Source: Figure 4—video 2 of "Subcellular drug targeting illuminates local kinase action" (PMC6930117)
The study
The authors built LoKI, a genetically encoded platform (a SNAP-tag fused to a targeting domain) that captures chloropyrimidine (CLP)-linked kinase inhibitors at a chosen place in the cell. Here the PACT domain puts it at centrosomes. They use it to study local roles of the mitotic kinases Plk1 and Aurora A.

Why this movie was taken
It compares human U2OS osteosarcoma cells given the same two inhibitors together, 250 nM CLP-BI2536 (Plk1) and 100 nM CLP-MLN8237 (Aurora A). LoKI-on cells can bind the drugs at centrosomes; LoKI-off control cells cannot, so the drugs stay free to spread through the cell. Three single cells are stacked: LoKI-off (top), LoKI-on (middle) and a second LoKI-on cell (bottom). The grey signal is GFP-histone H2B, which marks the DNA. Cells were released from a thymidine block 4 h before drug was added. Widefield time-lapse, 10X objective, one frame every 5 min; the printed clock runs from 0 to 220 min. Scale bar 5 µm.

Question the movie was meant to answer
How does each cell go through mitosis, and how long does it take, when the inhibitors are free in the cell or captured at centrosomes?

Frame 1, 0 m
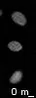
All three U2OS cells are still before nuclear envelope breakdown: GFP-H2B fills a single smooth-edged oval nucleus in each, with no separate chromosomes or metaphase plate. They were released from a thymidine block at least 4 h ago, but the clip's clock need not start at drug addition, and H2B alone cannot place them between late S and the end of G2. The LoKI-off and first LoKI-on nuclei look faintly textured and the second LoKI-on nucleus smoother, which could be early chromatin condensation, but a 10X widefield image cannot separate that from ordinary heterochromatin texture.

Ahead of them lies a sequence that in other work depends on both drugged kinases. Aurora A activates Plk1 in G2, and the two drive centrosome maturation, in which pericentriolar material expands and recruits γ-tubulin to nucleate microtubules. The centrosomes then separate into a bipolar spindle, chromosomes congress, and the spindle checkpoint delays anaphase until kinetochores are attached. Plk1 also acts at kinetochores and the midzone, and Aurora A on spindle microtubules.

The experiment asks how much of this depends on the centrosomal pools. In the LoKI-on cells, PACT-anchored SNAP should concentrate both inhibitors at centrosomes; in the LoKI-off cell they stay diffuse. Only DNA is labelled, so spindle defects must be inferred from chromosome arrangement and from the time between condensation and anaphase.

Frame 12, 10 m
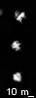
All three U2OS cells enter mitosis, so Cdk1-cyclin B has switched on in each despite free or centrosome-captured inhibitor. At 5 min the LoKI-off chromatin is coarse and ragged-edged and the first LoKI-on nucleus has rounded up and is still mottled, while the second LoKI-on nucleus still looks smooth. By 10 min every nuclear outline is gone and the H2B is packed into a smaller, brighter mass, as expected when chromosomes condense and the envelope breaks down. The cells were probably at the G2–prophase boundary when the clips began. The paper's DMSO clips also condense by 5–10 min, so the clips were probably aligned to mitotic entry and cannot show whether drug delays it; in other work on U2OS, free MLN8237 does slow entry (PMC4171625).

The LoKI-off cell has already gathered much of its DNA into a bar, with some chromosomes off to one side, which suggests a bipolar spindle is capturing and congressing them. Both LoKI-on cells hold compact, lobed clumps without a bar. That could be ordinary prometaphase, a tilted plate or poor pole separation; it is too early to tell.

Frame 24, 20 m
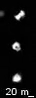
The LoKI-off cell is drawing its chromosomes together while the two LoKI-on cells still show no edge-on plate. In the LoKI-off cell, the outlying chromosomes dwindle by 15 min and nearly all lie in or beside the bar by 20 min. The bar keeps its orientation, so its flared ends are probably peripheral chromosomes not yet tightly aligned, not anaphase, which would split it across its width. Opposed spindle poles are therefore probably pulling despite free inhibitor, but the plate is not yet tight.

The first LoKI-on cell rearranges its chromosomes from an open horseshoe at 15 min into a ring around a DNA-free centre at 20 min. Plk1 inhibition is known to produce such a ring around duplicated but unseparated centrosomes (PMC5701047), which fits captured drug blocking pole separation. A bipolar spindle viewed down its axis gives a ring too: in the paper's DMSO movie, a LoKI-on cell turns its plate into a ring with a central hole 5 min before anaphase. Shape alone therefore cannot decide. The second LoKI-on cell stays a compact, rounded mass, consistent with prometaphase or a tilted plate. No cell has separated its chromatids.

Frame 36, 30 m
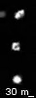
None of the three cells has entered anaphase about 20 to 25 min after chromosome condensation, so sister chromatids are still joined. This is not yet a delay: the paper's DMSO-treated LoKI cells take about 25 to 35 min, and control U2OS cells average 35 min from rounding to segregation (PMC4171625).

The LoKI-off cell does not tighten its plate. By 25 min its bar has broadened, with fainter chromatin along one flank, and by 30 min that flank is notched but the DNA has not split into two sets. The plate has either tilted, which widens it without shortening it, or is losing alignment. Free inhibitor weakening kinetochore attachments or spindle balance could cause the latter, and unattached kinetochores would keep the checkpoint on. A DMSO cell's plate also broadens briefly, so this alone is not a drug effect.

The first LoKI-on cell keeps its DNA-free centre for a third frame, but the ring opens into a C. Persistence shows the arrangement is stable, yet both poorly separated poles and an end-on bipolar spindle remain possible. The second LoKI-on cell gathers its chromosomes into a rounder, more compact mass, still without a recognisable plate.

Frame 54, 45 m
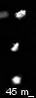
The first LoKI-on cell abruptly reorganises its chromosomes, while the other two stay unresolved. Its ring persists to 35 min, opens by 40 min into a V with protruding chromosome arms, and by 45 min most of its DNA forms a thick, uneven bar with a faint projection on one flank, probably a chromosome not yet aligned. The bar makes a bipolar spindle more likely: one may have formed late, or one seen end-on may have rolled onto its side, with the ragged V favouring some real rearrangement. A monopolar array seen edge-on could also look like this, so a lasting plate or anaphase must decide.

The LoKI-off cell still fails to show a tight plate. Its chromatin is widest at 35 min, with no loss of length, and keeps shifting gaps and ragged ends through 45 min. A plate tilted along its long axis would widen in this way, while the ragged ends suggest some chromosomes are poorly aligned; free inhibitor weakening attachments is one possible cause. The second LoKI-on cell barely changes. About 35 to 40 min after condensation, no cell has separated its chromatids. The paper's DMSO-treated LoKI cells have all reached anaphase by this stage, so all three cells, including the free-drug cell, now look slow and the checkpoint is probably still active.

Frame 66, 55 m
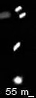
The LoKI-off cell enters anaphase, about 45 to 50 minutes after condensation. That is slower than the 25 to 35 min of the paper's DMSO-treated LoKI cells, so free inhibitor may itself be slowing this cell. Its ragged chromatin tightens into a smooth, thick band by 50 min, and by 55 min it has split across its width into two parallel, similar-sized sets about 6 µm apart. A functional bipolar spindle therefore formed despite free inhibitor. Underneath, the checkpoint has presumably been satisfied, letting APC/C-Cdc20 trigger securin destruction so separase can cleave cohesin. No clear lagging chromosome or bridge remains between the sets. Any poor alignment earlier was at most temporary.

The first LoKI-on cell draws its stray chromatin into a narrow, straight plate, further weakening the monopolar reading and fitting late biorientation or a spindle rolled into side view. It has not divided, so its checkpoint may still be active or only just satisfied. The second LoKI-on cell keeps its compact, rounded mass, consistent with prolonged prometaphase or a plate tilted toward the viewer. The LoKI-on cells now lag the free-drug control, but these are only three cells.

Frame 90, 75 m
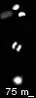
The first LoKI-on cell enters anaphase between 70 and 75 min, about 65 to 70 min after condensation and 20 min behind the free-drug control. It keeps a plate through 70 min, bowed at 65 and straighter at 70, then splits it into two parallel, similar-sized sets. This rules out a lasting monopolar spindle; if its poles were ever unseparated, that was a transient phase. Its side-on plate lasts some 20 to 25 min before anaphase, longer than is needed merely to gather chromosomes, so a few poorly attached kinetochores probably kept the checkpoint on although the plate looked aligned. In HeLa cells, low-dose co-inhibition of Plk1 and Aurora A likewise delays mitosis after the plate has formed (PMC4496220).

The LoKI-off cell finishes most of its separation by 60 min, then its chromatin sets become plumper, one rounded and the other cupped around the side facing its pole. Both are probably in telophase, with nuclei beginning to re-form. Cytokinesis cannot be seen with H2B.

The second LoKI-on cell keeps its compact mass, with chromatids unseparated over an hour after condensation, consistent with sustained checkpoint arrest.

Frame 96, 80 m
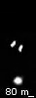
The first LoKI-on cell drives its sister chromatids well apart, so its spindle does effective anaphase work even with drug captured at centrosomes. The distance between its two sets grows by about half in 5 min, from roughly 4.6 to 7.0 µm, with no visible bridge or lagging chromosome. That reaches the 6.5 to 8 µm of the paper's DMSO-treated cells. Kinetochore-fibre shortening and spindle elongation probably both contribute, but unlabelled poles prevent separating them. The sets are no longer quite parallel, perhaps because they swivel as they move poleward. In other work, blocking Plk1 at anaphase onset leaves chromosome-to-pole movement intact but stops spindle elongation and cytokinesis (PMC1853238); here segregation evidently works, though cytokinesis is still untested.

The second LoKI-on cell keeps its compact mass about 70 min after condensation, so its sister chromatids probably remain joined under checkpoint arrest. The two LoKI-on cells therefore differ in severity, perhaps through different LoKI expression or drug capture.

The LoKI-off panel is blank because its clip has apparently ended, not because the cell died; its last visible state was probable telophase.

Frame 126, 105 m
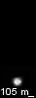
The first LoKI-on cell finishes segregating its chromosomes and moves toward telophase. The gap between its chromatin sets grows less than a tenth from 80 to 95 min, so the fast poleward phase was largely over by 80 min. Both sets bend so that their concave sides face away from each other, toward the presumed poles, as when kinetochores are drawn to a focus and arms trail. By 95 min one set is broader, fainter and notched, perhaps early decondensation or a tilt. Its clip then ends, leaving nuclear re-formation and cytokinesis unresolved.

The second LoKI-on cell still has one compact chromatin mass, 95 to 100 min after condensation, with neither anaphase nor the expansion expected of mitotic slippage. Cyclin B–Cdk1 therefore probably remains active under the checkpoint. From 95 min its centre looks dimmer and patchy, but the whole mass also dims slightly, so part of this is probably a change in focus. Faint gaps could mean chromosomes around poorly separated poles or a plate seen face-on; they decide nothing yet.

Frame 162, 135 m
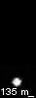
The second LoKI-on cell, the only one still shown, remains in mitosis about 125 to 130 min after condensation, more than twice the control's time to anaphase. Its H2B stays in one compact mass, with neither two separating sets nor a spreading, smooth-edged nucleus. The checkpoint therefore probably still restrains APC/C-Cdc20, keeping cyclin B and securin high and sister chromatids joined.

The arrest is not static: dim patches inside the mass shift between frames, and by 135 min its outline is angular, with short projections that are probably chromosome arms or small chromosome groups. Microtubules are probably still moving chromosomes without producing an anaphase. The off-centre gap at 115 min does not persist as a clear ring, so it gives little support to a rosette around unseparated poles, although these remain possible. From 125 min the chromatin brightens, but only back to about its level before 95 min, and the mass becomes slightly wider. This argues against extra compaction during the arrest and fits a change in focus or tilt.

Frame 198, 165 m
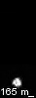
The second LoKI-on cell stays arrested about 155 to 160 min after condensation, more than three times the control's time to anaphase. Its chromatin remains one dense mass, without lasting separation or nuclear expansion, so the checkpoint is probably still sustaining cyclin B–Cdk1 activity and sister cohesion.

Chromosomes keep shifting within the arrest. A small gap appears at 140 min and closes by 145, when a short projection, probably a chromosome arm or small group, sticks out from one side and then merges back. By 165 min a clearer, elongated DNA-poor gap lies off-centre, with chromatin around it. Recurring gaps fit a rosette around poorly separated poles, but they fit a bipolar plate seen face-on and wobbling just as well: a DMSO-treated LoKI-on cell in the paper shows a similar-sized, holed mass when its plate turns toward the viewer, and plates flip on their axis during Plk1-inhibitor arrest in HeLa cells (PMC4496220). In U2OS, low MLN8237 doses also misorient divisions (PMC4171625). The gap is too new and too enclosed by chromatin to call anaphase.

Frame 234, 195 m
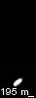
The second LoKI-on cell finally shows an edge-on metaphase plate, more than two and a half hours after condensation. The gap seen at 165 min closes by 170 as the DNA becomes a lopsided mass with a projecting arm, and by 175–180 min the chromosomes form a straight bar. The bar then keeps its orientation and becomes thinner and smoother-edged, with no obvious stragglers by 195 min. The fast change followed by stability suggests that opposed poles now pull on bioriented chromosomes. The cell either built a bipolar spindle late or rolled an existing tilted one into side view; the lopsided, ragged intermediate favours some real congression, but rolling cannot be excluded.

Any rosette around unseparated poles can have been at most temporary. The plate has been visible for 15–20 min without splitting, much as in the first LoKI-on cell, so sister chromatids remain joined. A few weak attachments may still sustain the checkpoint, or APC/C-driven securin and cyclin B loss may not yet be complete.

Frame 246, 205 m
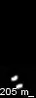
The second LoKI-on cell enters anaphase between 195 and 200 min, about 190 min after condensation and roughly four times the control's interval. Its plate, seen edge-on for about 20 min, splits across its width into two parallel, similar-sized sets. By 205 min the distance between them has nearly doubled, from about 4 to 8 µm, and one set is cupped on the side facing away from its sister, as when kinetochores lead toward a focused pole and arms trail.

This confirms a working bipolar spindle and, with the earlier arrest, rules out permanent monopolarity or slippage. Checkpoint silencing has probably let APC/C-Cdc20 release separase; such rapid, symmetric movement fits cohesin cleavage better than gradual cohesion fatigue. No bridge or laggard is evident, though small ones could escape a 10X image.

Both LoKI-on cells spent about 20 min with a visible plate, so most of this cell's extra delay came before the plate could be seen. If that also means before alignment, captured drug slowed spindle assembly or biorientation. A plate lying face-on for much of the arrest would instead put the delay in metaphase. In either case anaphase movement itself was not slowed.

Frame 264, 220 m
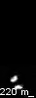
The second LoKI-on cell has completed its poleward chromosome movement and is probably moving from late anaphase into telophase. Its two sets stay roughly 8 µm apart from 205 to 220 min, so the spindle did nearly all the separating within about 10 min of anaphase onset. The sets pivot out of parallel and bow with their concave sides facing away from each other, as when kinetochores gather toward poles and arms trail; the swivel could come from spindle disassembly or daughter-cell reshaping. The H2B remains dense, without clear nuclear expansion. A faint spur on one set at 220 min may be a chromosome arm or early loosening; the printed clock hides part of this set.

All three cells segregated two similar-sized sets, but condensation to anaphase took roughly 45–50 min with free inhibitors and 65–70 and 190 min in the LoKI-on cells. The paper's DMSO movie gives about 25 min for a LoKI-off and 35 for a LoKI-on cell, so free drug probably slows mitosis somewhat and captured drug more. This fits centrosomal Plk1 and Aurora A speeding spindle assembly or the satisfying of the checkpoint, though so few cells cannot prove it, and cytokinesis remains unseen.

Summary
Mitotic cells condense their chromosomes, build a bipolar spindle and align them. The spindle checkpoint delays anaphase until kinetochores attach, then APC/C-Cdc20 lets separase free the sister chromatids. In other work, Plk1 and Aurora A support centrosome maturation and pole separation. GFP-H2B shows only the chromosomes, so spindle and checkpoint states are inferred.

All three U2OS cells condense their chromatin by 5–10 min. The clips were probably aligned to mitotic entry, so they cannot show whether drug delays it. The LoKI-off cell gathers a ragged bar, tightens it by 50 min and enters anaphase by 55. The first LoKI-on cell holds a ring or horseshoe from 15 to 35 min, forms a bar by 45 and enters anaphase by 75. The second stays a compact, shifting mass until an edge-on plate appears at 175–180 min, then divides its chromatids by 200. Each cell segregates two similar-sized sets, ending 7–8 µm apart, without an obvious bridge or laggard. The LoKI-on delays probably reflect slow spindle assembly or attachment under a sustained checkpoint.

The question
The movie answers partly. With free inhibitors, the cell takes about 45–50 min from condensation to anaphase; with centrosome-captured inhibitors, the two cells take about 65–70 and 190 min. In the paper's separate DMSO movie, a LoKI-off cell takes about 25 min and a LoKI-on cell about 35. Both drugged LoKI-on cells still segregate their chromosomes, so captured drug appears to delay mitosis here without permanently blocking it. Key frames are 10 min (all condensed), 55, 75 and 200 min (the three anaphases), and 80 and 165 min (the second LoKI-on cell still undivided). This supports a role for centrosomal Plk1 and Aurora A in timely mitosis. It cannot prove one: there are three selected cells, only two undrugged cells in another clip, no spindle or kinase-activity marker, and cytokinesis is unseen.

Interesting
1. Both LoKI-on cells show an edge-on plate for about 20–30 min, although their total delays differ nearly threefold. The variable step may be reaching alignment, perhaps set by LoKI expression or drug capture. Confidence is low to moderate: the second cell's compact mass is as large as a DMSO cell's plate seen face-on, so it may have been aligned but tilted for much of its arrest. In HeLa cells, Plk1 and Aurora A co-inhibition delays mitosis after plate formation (PMC4496220). Test: correlate SNAP occupancy at centrosomes with each phase across many cells, imaged in 3D.

2. The first LoKI-on cell's ring, and recurring gaps in the second, could be transient rosettes around poorly separated poles, or bipolar spindles pointing toward the viewer. A DMSO LoKI-on cell shows a holed ring 5 min before a normal anaphase, and low MLN8237 doses misorient U2OS divisions (PMC4171625), so tilt is at least as likely. Confidence is low. Test: image centrin, γ-tubulin and microtubules in 3D.

3. The LoKI-off cell is slower than both DMSO cells, and its plate looks loose around 25–45 min before tightening just ahead of anaphase. Free inhibitor might mildly weaken attachments, making this control an affected cell. Confidence is low to moderate for the delay and low for its cause, since normal variation or tilt could widen a plate. Test: time many LoKI-off cells with and without drug, imaging Mad1 or Mad2 at kinetochores in 3D.

